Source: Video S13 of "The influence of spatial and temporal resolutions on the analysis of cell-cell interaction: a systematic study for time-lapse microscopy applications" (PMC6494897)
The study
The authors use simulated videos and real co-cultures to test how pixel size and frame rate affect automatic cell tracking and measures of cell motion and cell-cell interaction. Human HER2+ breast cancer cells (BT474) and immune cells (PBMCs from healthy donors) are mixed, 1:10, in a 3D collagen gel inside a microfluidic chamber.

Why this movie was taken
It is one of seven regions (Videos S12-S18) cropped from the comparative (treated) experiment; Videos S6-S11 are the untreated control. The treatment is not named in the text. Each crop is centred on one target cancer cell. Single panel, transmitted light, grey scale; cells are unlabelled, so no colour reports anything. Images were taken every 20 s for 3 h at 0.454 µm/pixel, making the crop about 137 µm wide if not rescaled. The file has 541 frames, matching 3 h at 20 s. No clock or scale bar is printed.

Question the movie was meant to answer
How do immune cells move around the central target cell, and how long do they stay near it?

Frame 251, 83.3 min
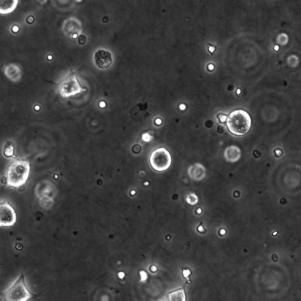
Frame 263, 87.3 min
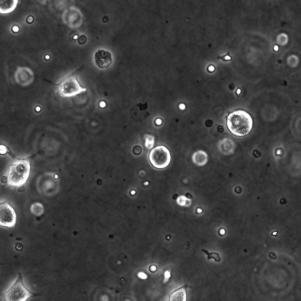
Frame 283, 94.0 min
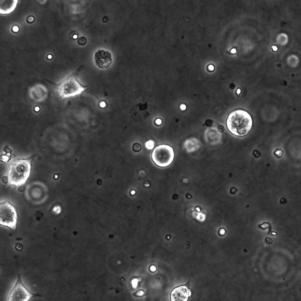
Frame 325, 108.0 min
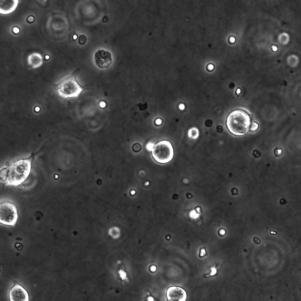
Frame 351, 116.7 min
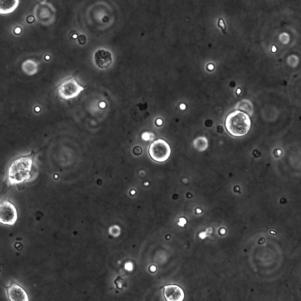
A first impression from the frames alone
A crawling cell appears to pick up or drag a small inert body and leave it elsewhere. Until about 87 min a small dark-rimmed body holds almost the same place for over an hour. At 92.3 min a branched crawler sits on it. At 97.7 and 102.7 min that place looks empty, and a similar oval body lies nearer the bright neighbour, displaced by somewhat less than one target-cell diameter. It stays near the new site to 180 min with small shifts. The bright neighbour also looks flatter and dimmer for a while after the visit. The notes describe crawlers reaching small bodies but not moving them. This may be a motile cell (possibly a monocyte or lymphocyte) adhering to debris or a dead cell, towing it through the gel and releasing it without taking it up. A body that can be shifted this way is probably held loosely in the matrix. Transport is inferred, because the two bodies could be different objects.

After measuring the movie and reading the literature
Crawling cell shoves a small body aside
In one event in one movie, a crawling, probably immune cell met a small particle that had stayed within about 5 pixels (roughly 2 micrometres) of one place for 90 minutes, and the particle moved about 6 micrometres during contact, mostly ahead of the cell, and never returned to its old place.

This is one event in one movie. The tests that would settle its mechanism, imaging the collagen and measuring adhesion or force, cannot be run on unlabelled footage, and no second example was found.

A small dark-rimmed body, about 5 by 3 µm, sits at the lower right of the co-culture. For 90 minutes it jiggles and turns within 5 pixels of its mean place, as expected of a particle caught in a gel pocket. A branched crawling cell arrives from the lower left. The body is still during the approach and starts moving at contact, frames 272 to 273. In the fastest steps it lies ahead of the crawler. The crawler then squeezes past, crosses a bright neighbour and leaves. Its rear process touches the body for a few frames, but the body barely moves then. The first reader saw a real displacement; 'pick up and drag' fits less well than 'push and pass', although adhesion at the front remains possible.

It is the same object: followed through the transit, similar in size afterwards, with the old site empty. Stage drift is below one pixel. It moved about 14 pixels during contact; the difference between averages is 19 pixels, because it slid further after release. Earlier wander over the same gap never exceeded 3.2 pixels. It stayed at least 14 pixels from home to the end.

Several results limit the claim. Of two in-focus visits to this body, only one moved it; the earlier crawler left it in place. After release the body shifted up to 7.8 pixels over the same gap, so the later slide cannot be credited to the crawler. The wider wander is partly slow drift, so a looser pocket is only suggested. Another body hopped about 5 pixels with no crawler seen. The bright neighbour became elongated and dimmer; its shape reverted near frame 360 but its brightness only partly.

None of five other movies, two of them controls, gave a second clear case, but the screen was noisy, crops overlap and contacts were not counted. Nothing can be said about frequency or treatment.

The paper does not report this in the passages read or in Fig. 6. Amoebae dragging beads and dendritic cells pushing beads in agarose are established. What remains is a single clear example of lasting displacement in collagen, useful mainly as a prompt for an experiment with labelled particles.

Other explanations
Main-cause probabilities, to add to 80% for pushing:
1. Adhesion and towing (first reader): 10%. For: front contact may be adhesive; rear process touches the body in 279-282. Against: body leads during the large movement and barely moves when behind.
2. Gel deformed by the crawler carries the body: 6%, and plausible as a contributor. For: the bright neighbour changes shape. Against: its centre moved only ~2 px while the body moved 14. Fibres were not imaged.
3. Chance hop: 2%. For: (82,42) hopped ~5 px with no crawler seen; this body later shifted 7.8 px. Against: ~14 px locked to contact; maximum earlier shift 3.2 px.
4. Two different bodies or change of focus: 1%. Against: followed through transit, old site empty.
5. Drift, encoding, or the large out-of-focus cell beneath: 1%. Against: drift <0.9 px; that cell is there before and after.

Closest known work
Nearest opened: PMC6364505 (passages). Dictyostelium cells pick up and drag 15 µm beads that are still until touched; 24 of 44 contacts fall in one outcome class (55%; the sentence was cut off, so the class is not stated in what I read). Same: an inert object moved only on contact. Differs: amoeba, sustained adhesive carrying.
PMC12307229 (opened, passages): dendritic cells under agarose push embedded beads and the substrate relaxes. Same: leukocytes displace beads by pushing. Differs: reversible, agarose.
PMC12889812 (search opening only): neutrophils exert expansile force on epithelial cells. PMC6402705 (search opening only): microglia travel with debris.
Left as new: one example of lasting displacement of a loose particle in collagen by a crawling, probably immune cell, without uptake. This is a change of setting, not of principle.

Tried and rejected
Automatic tracking through contact failed; tracks were reseeded outside the visits and the event read by eye. Several comparison tracks (for example 18,245 and 168,237) jumped to other objects and were discarded.
The loss screen recovers the S13 event but is dominated by rings and cancer-cell edges. Candidates in checks were self-moving cells, reorientations, small hops or drifting specks. The ring body near the target (~135,148) wanders beside active cells; it was judged ambiguous and not counted either way.
Exact duplicate frames were not found. The call budget ended before a count of all crawler contacts or a control count of untouched bodies could be made.

